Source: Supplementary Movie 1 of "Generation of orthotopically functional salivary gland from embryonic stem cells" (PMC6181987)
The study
The authors culture mouse embryonic stem cells as floating 3D aggregates, take them towards oral ectoderm with growth factors and inhibitors, add the transcription factors Sox9 and Foxc1 with adenoviruses, and culture the isolated outer layer with FGF7 and FGF10. They test how far the resulting tissue, which they call iSG, resembles embryonic salivary gland.

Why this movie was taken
It is part of the in vitro functional testing of iSGs. The tissue was loaded with the calcium indicator Fluo-4 (green, brighter when intracellular calcium rises), washed, and imaged on a confocal microscope (Nikon A1R) while 100 µM carbachol, a muscarinic receptor agonist, was applied. Companion movies use 10 µM carbachol, or 100 µM after the blocker atropine. This is a single fluorescence view on a black background. No label, clock or scale bar is visible in the first and last frames; the frame interval, the moment of carbachol addition and the ES cell line used are not stated.

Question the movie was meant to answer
Does Fluo-4 fluorescence in the tissue change when carbachol is applied, and if so where and with what time course?

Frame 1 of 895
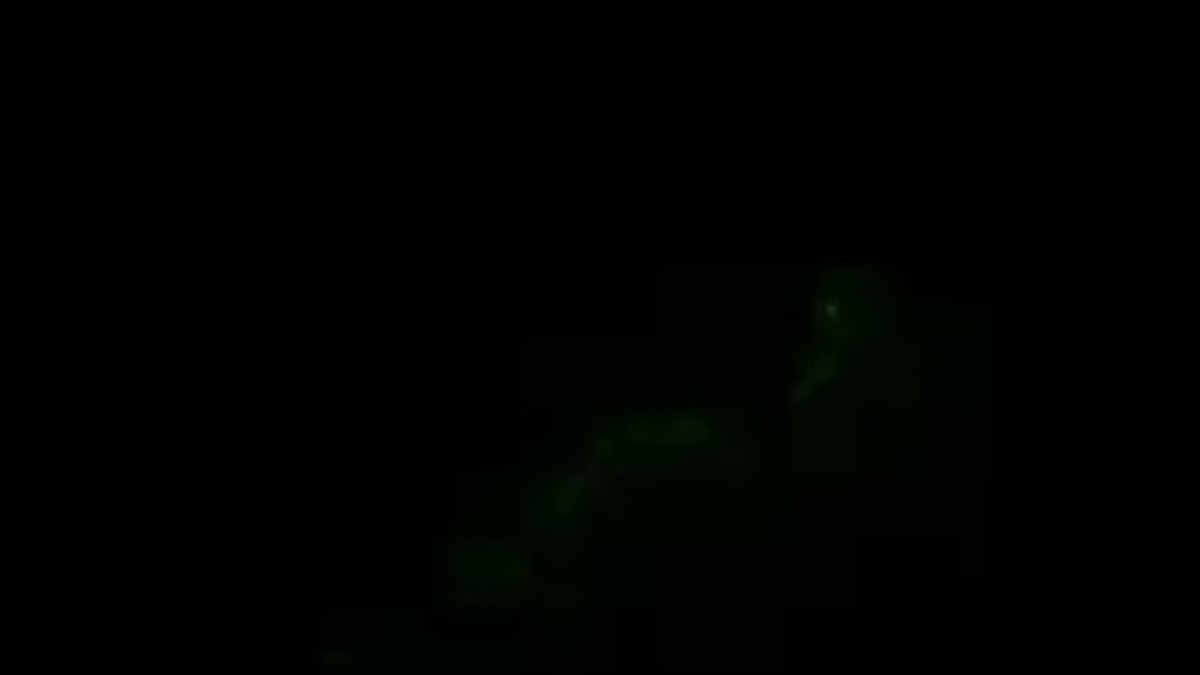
The tissue is an epithelium grown from mouse embryonic stem cells, and the experiment asks whether its cells can read the signal that nerves use to drive saliva secretion. In native salivary gland, acetylcholine from parasympathetic nerves binds muscarinic receptors (M3 and M1) on acinar cells. Gq then activates phospholipase C, and the IP3 it makes opens calcium channels in the endoplasmic reticulum. Emptied stores trigger calcium entry across the plasma membrane, which sustains the response. The calcium opens apical chloride channels and basolateral potassium channels, and water follows the ions into the lumen, partly through aquaporin-5. Carbachol mimics acetylcholine but resists cholinesterase, so the drive should persist; Fluo-4 reports only the calcium step, not secretion.

At this moment the cells appear to be at rest, with low cytosolic calcium: Fluo-4 is barely above background along a broken, winding band, probably the edge of the tissue or its lobes. One small spot, about cell-sized or less, is brighter; it could be a spontaneously active cell, a damaged calcium-loaded cell or trapped dye. Because a single-wavelength dye also dims with poor loading or focus, this frame sets a baseline rather than a calcium concentration, and dark regions may simply hold little dye.

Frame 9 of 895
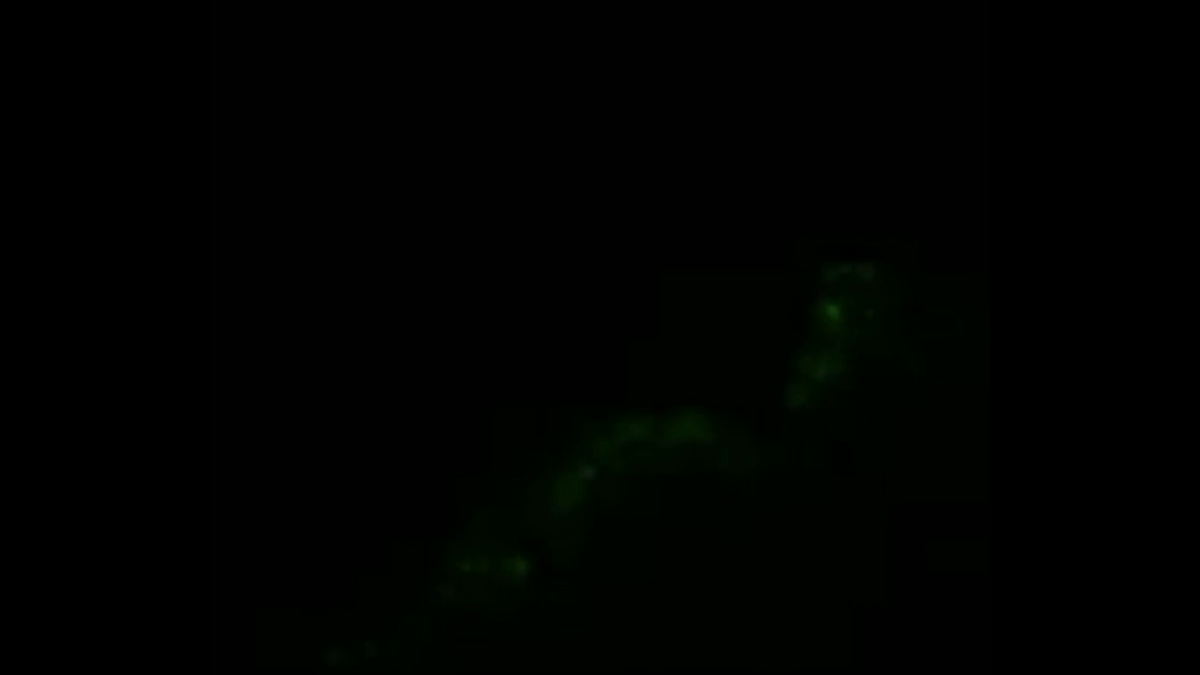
The cells are probably still at rest; the small rise in Fluo-4 signal is not yet good evidence that calcium has moved. Separate stretches of the tissue brighten slightly and sharpen together, within a few frames, and then hold steady. A calcium wave passed between neighbours through gap junctions should spread from a starting point, and none is visible. An agonist in the bath could raise calcium in many cells almost at once, but faint detail filling in as the compressed video starts would look the same, and the moment of carbachol addition is unknown.

The dim first frame therefore probably understated the resting signal, and this one makes the better baseline. The band now resolves into patches and brighter spots, some perhaps single cells, so the cells differ in resting calcium, dye load or depth in focus. The spot noted earlier stays bright, which argues against a brief spontaneous spike and leaves a calcium-loaded cell or trapped dye more likely.

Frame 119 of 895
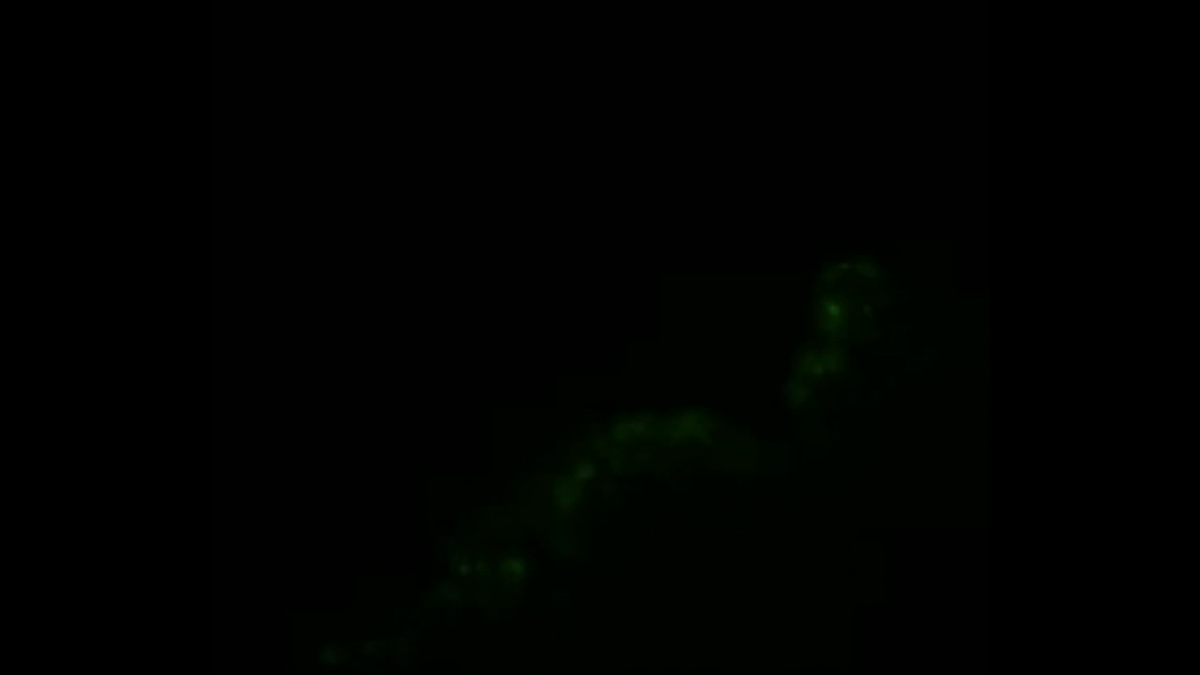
The cells still appear to be at rest: over more than a hundred frames, the same patches and spots keep nearly the same Fluo-4 signal. A few patches look marginally brighter or better defined at the end, but the difference is about as large as the fluctuation along the way, and slight tissue movement or refocusing could produce it. No cell shows a clear spike, oscillation or spreading wave, so spontaneous calcium release, if present, is too small or too brief to see here.

This steadiness favours the reading that the initial brightening came from the start of the video, since the signal settled without climbing further. The persistent bright spot again fits a calcium-loaded or dye-rich structure. The signal is not fading noticeably either, so bleaching or dye leak should not hide a later rise. Most likely carbachol has not yet reached the cells, though these frames alone cannot exclude cells that are exposed but unresponsive.

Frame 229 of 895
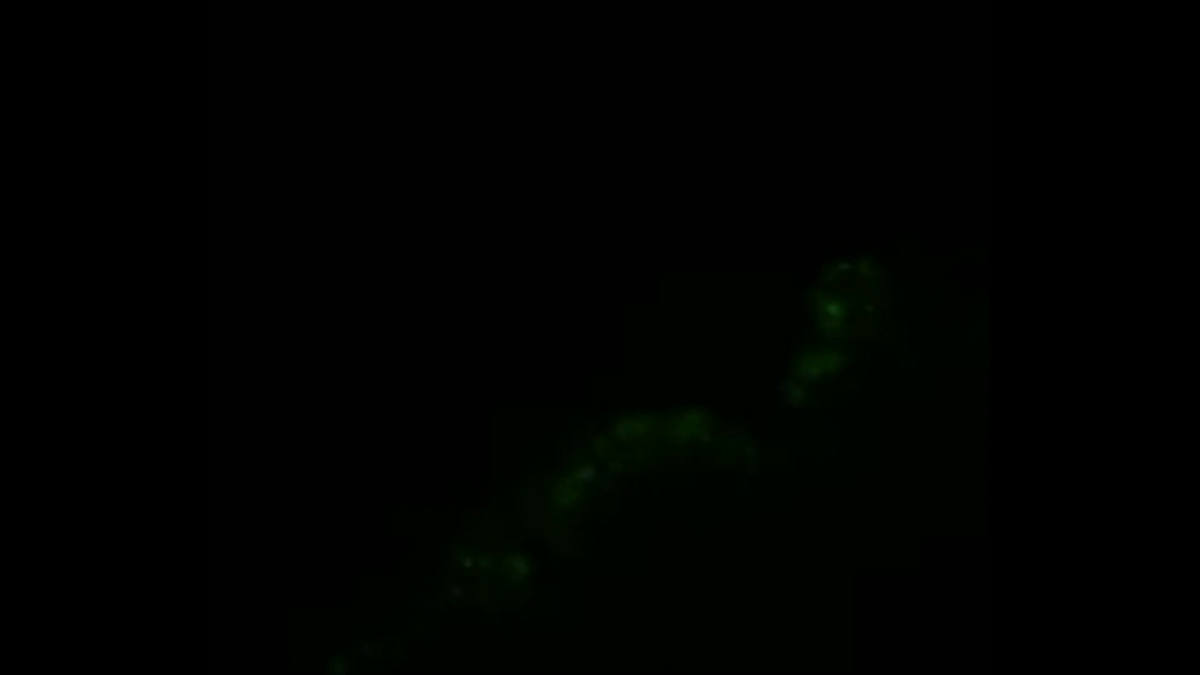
The cells still show no calcium response: the same patches and spots carry nearly the same Fluo-4 signal from start to end of the interval, and the small differences fall within the flicker between neighbouring frames. The lasting bright spot also stays lit, as a dye-rich or calcium-loaded structure would.

What does change slightly is the position of the tissue. The fainter cells toward one end of the band shift by a fraction of a patch width, while those at the opposite end barely move, so the tissue probably flexes or settles a little rather than drifting as a whole. Nothing suggests active contraction. The faint cells keep their signal as they move, so the shift takes little from the plane of focus. With no fading over more than two hundred frames, bleaching is slow under this illumination. This longer quiet stretch makes a firmer baseline, but it still cannot tell cells awaiting carbachol from exposed cells that do not respond.

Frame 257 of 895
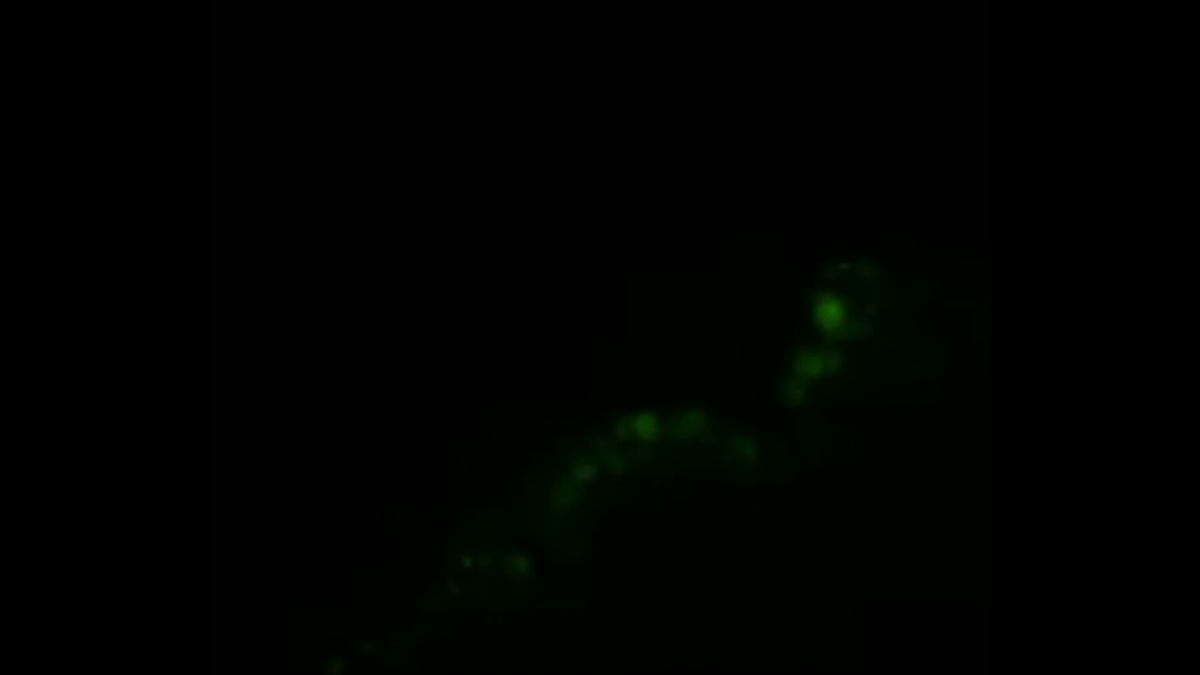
The epithelial cells have begun a calcium response, most likely because carbachol has now reached them. Fluo-4 stays flat until about frame 251, then climbs within six frames. Cells at the end holding the persistent bright spot brighten first, by frame 253. A separate cell at the top of the arch and the faint outer arch cell facing the first responders follow by frame 255. By frame 257 the top cell has more than doubled its signal, the outer one has risen by over half, and cells farther down the arch are starting, while the opposite end stays near baseline. Signal fills whole rounded cell profiles, as expected if muscarinic receptors drive IP3 production and stored calcium floods the cytosol; this movie cannot separate release from entry.

The cell between the outer and the top arch cells has hardly changed, so a simple wave passed neighbour to neighbour fits poorly. Uneven drug arrival or receptor number could explain the staggering; dye load would change the brightness of a response more than its start. A focus shift alone would hardly brighten such selected cells in sequence. The earlier suggestion of trapped dye or a damaged cell now looks less likely: the bright spot lies in or over a cell that responds.

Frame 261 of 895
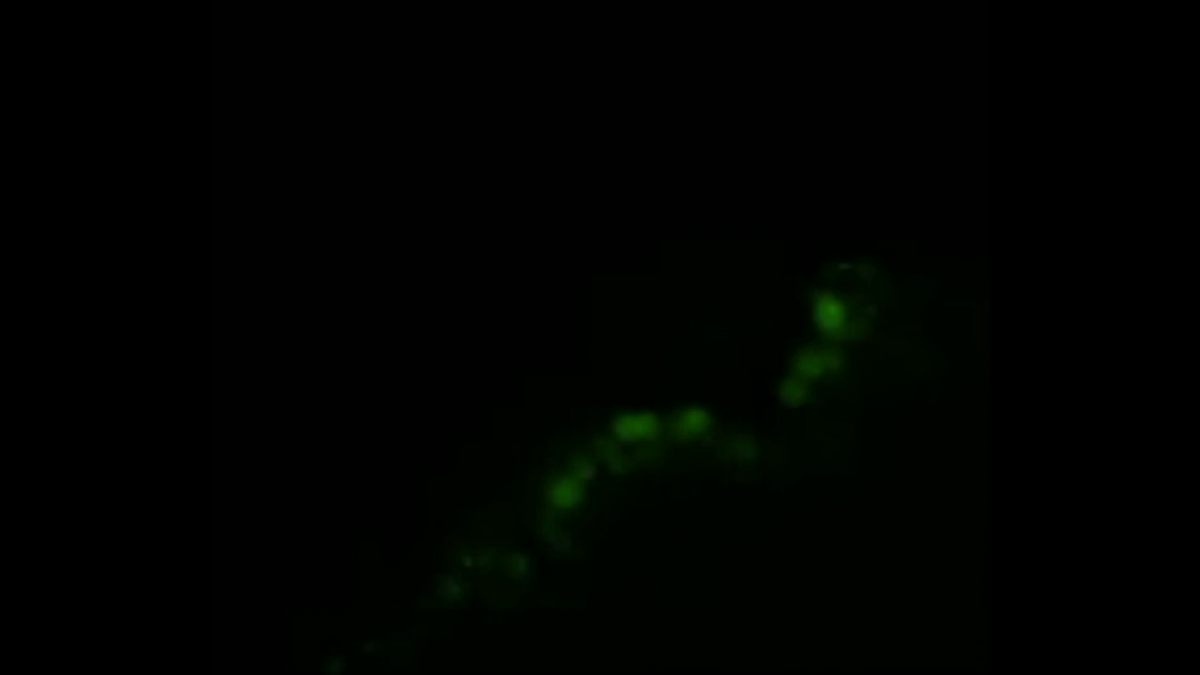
The calcium response is spreading to more cells, moving along the arch away from the end that responded first. The cell beside the first bright arch cell rises to match it, and the lagging cell on its other side doubles its signal; both jump by frame 259. A cell farther down the arch starts then and lights up strongly by frame 261, with faint rises beyond it. The cells beyond the gap are only beginning, and the very end is still at baseline. The early responders, including the outer arch cell, keep climbing, so their calcium is still building rather than falling back.

This order suggests a carbachol front crossing the tissue, with each cell rising steeply once enough receptors are occupied, because IP3 receptors open further as calcium climbs. The matched neighbouring pair could also reflect gap-junction coupling, which is known in native acini. But the cell next to the outer arch cell starts after a cell farther along, so neither a front nor coupling alone sets every start; receptor number or local access may delay it by a few frames. The outer arch cell stays dimmer than its neighbours although it started early, which fits less dye or a poorer focus.

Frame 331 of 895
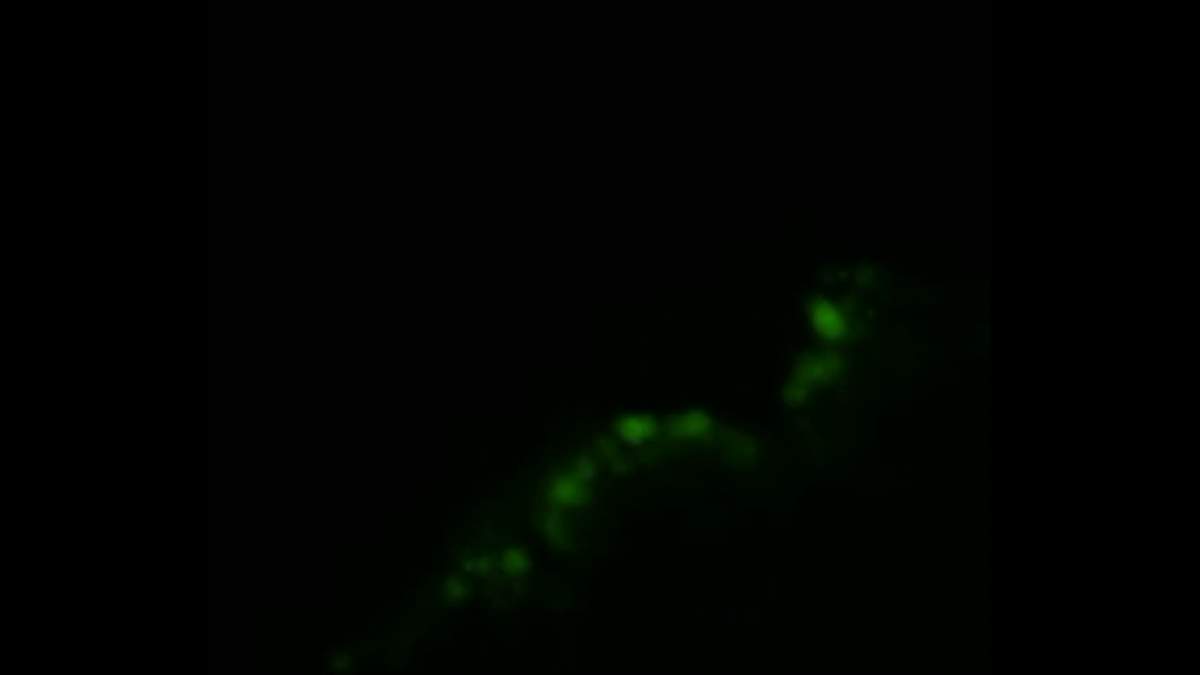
The calcium response has now reached the far end of the tissue, peaked and started to ease. A round cell beyond the dark gap past the arch lights up within about twelve frames, with weaker rises in cells around it, and the faint cells at the very end begin to rise by frame 265. The lower arch cells, especially the elongated one, brighten more gradually. The gap favours carbachol arriving through the bath over neighbour-to-neighbour relay, although unlabelled or out-of-focus cells could bridge it.

Once a cell has jumped, its Fluo-4 keeps creeping up and then crests at about frames 280 to 305, the strongest responders reaching three to four times their resting signal. By the end of the interval most have given back a tenth to a fifth of the rise, with no oscillation. In native acini, store-operated entry produces a sustained elevation after the first release (PMC12939591). These cells show a broad crest rather than a level plateau, so pumps are probably already gaining on release and entry. Bleaching or the slight tissue shift could add to the dimming, but the signal did not fade at all before stimulation.

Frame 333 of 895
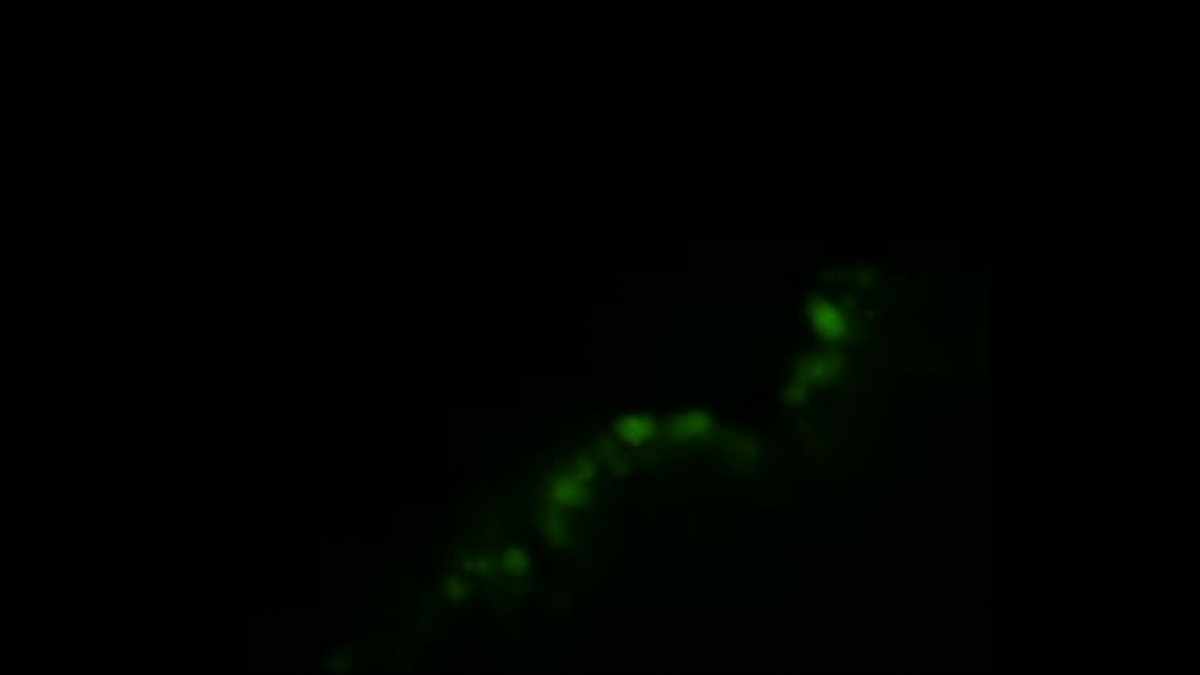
The cells keep calcium high, with no real change over these two frames. The strong responders at the first-responding end, along the arch and beyond the gap keep nearly the same Fluo-4 signal. Small differences in the texture and edges of the weaker cells appear across the whole tissue at once, without any cell rising or falling on its own, so they most likely come from video compression rather than calcium.

An interval this short cannot show whether calcium is slowly declining or oscillating. It does show that the elevated signal does not collapse abruptly in any strong responder. That is compatible with carbachol still occupying the receptors while release and entry lag only slightly behind the pumps. The decline that began after the crest needs a longer stretch to be followed.

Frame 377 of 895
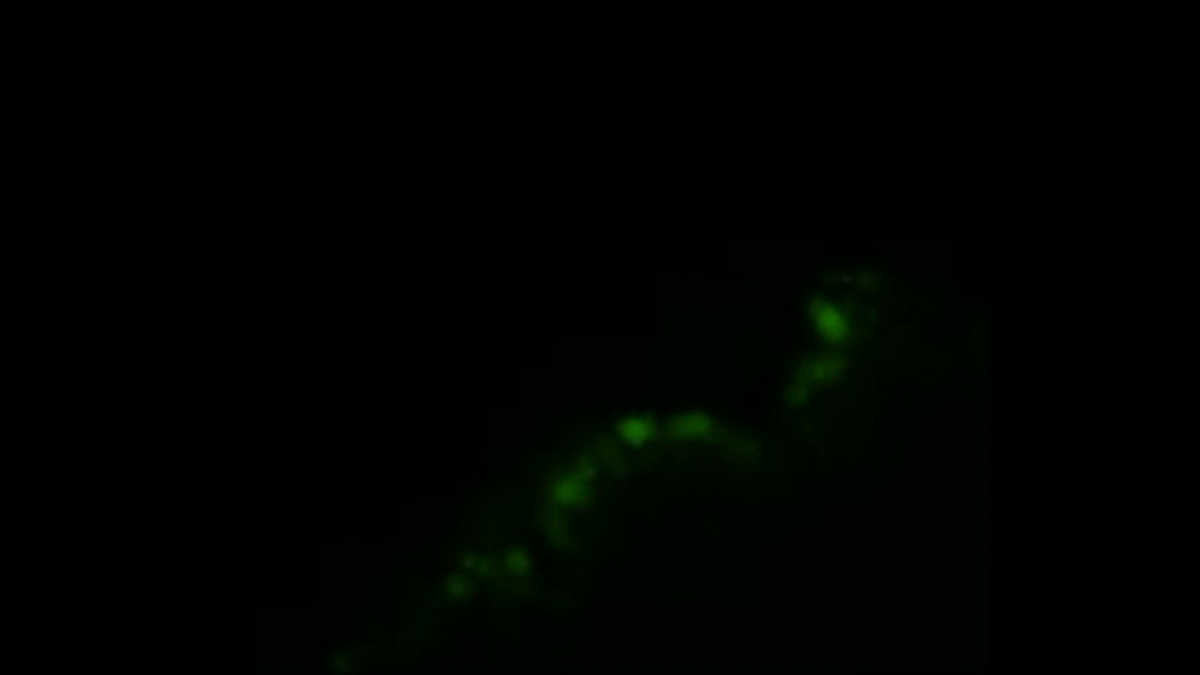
The cells are still responding, but calcium is clearly falling from its crest, in strong and weak responders alike. Over this longer stretch, Fluo-4 dims gradually everywhere, until roughly 60% of the rise remains in the tissue. The brightest cell, the lower arch cell and the first bright arch cell keep about two thirds to four fifths of theirs. The outer arch cell, the patch beside the brightest cell and the round cell beyond the gap keep about half. No cell spikes or oscillates.

SERCA and plasma-membrane pumps could be gaining on a shrinking supply as stores empty or receptors desensitise, with calcium entry keeping the signal above rest; this movie cannot separate these steps. Bleaching cannot be the main cause: the signal was stable before stimulation, and in the atropine companion movie it fades by only a few per cent over a similar stretch. The tissue also shifts slightly, so some weak cells may be leaving focus, and near-saturated dye could make the strongest cells seem to hold up better. The uneven decay is therefore suggestive rather than proof that the cells differ in calcium clearance.

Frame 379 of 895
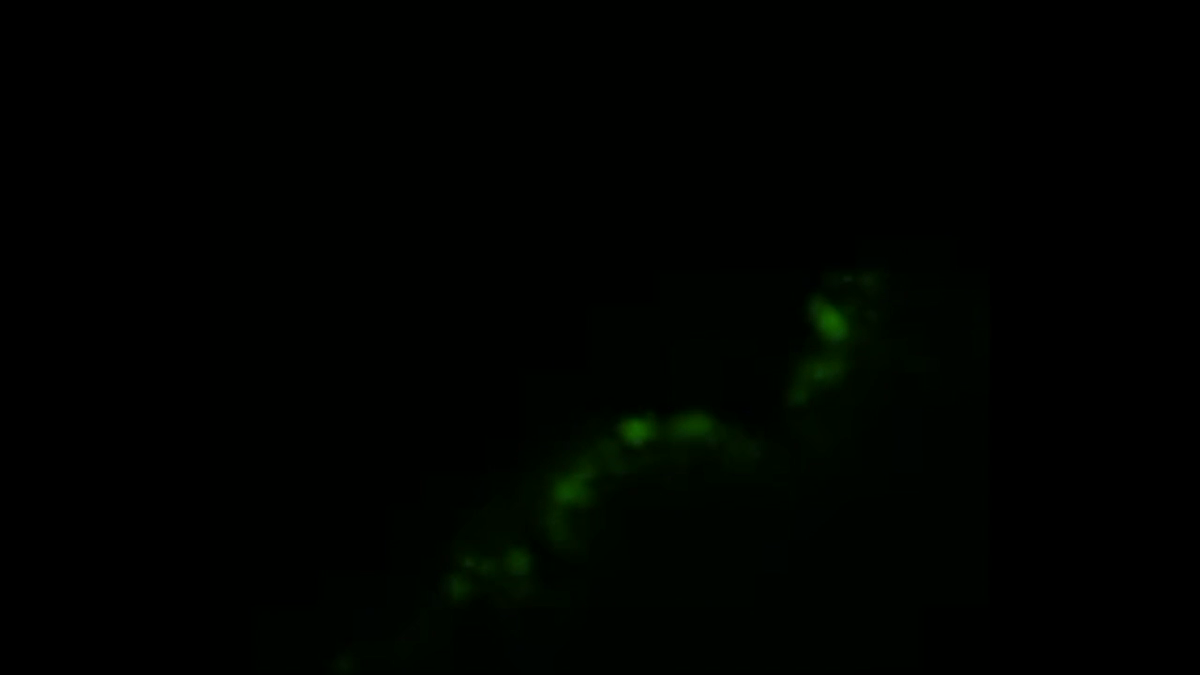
The cells are still holding raised calcium, with no real change over these two frames. The strong responders at the first-responding end, along the arch and beyond the gap keep nearly the same Fluo-4 signal, and no cell spikes, recovers or drops to rest. The weaker cells soften or lose fine texture across the whole tissue at once, which fits a video compression refresh better than many cells changing calcium together.

The dimmest cells can thus change appearance without a calcium event, so their faster decline in the previous stretch is less secure than the fall shared by all the bright cells. Carbachol is probably still driving the receptors, with pumps running somewhat ahead of release and entry, but a slow decline would be invisible over so short a step.

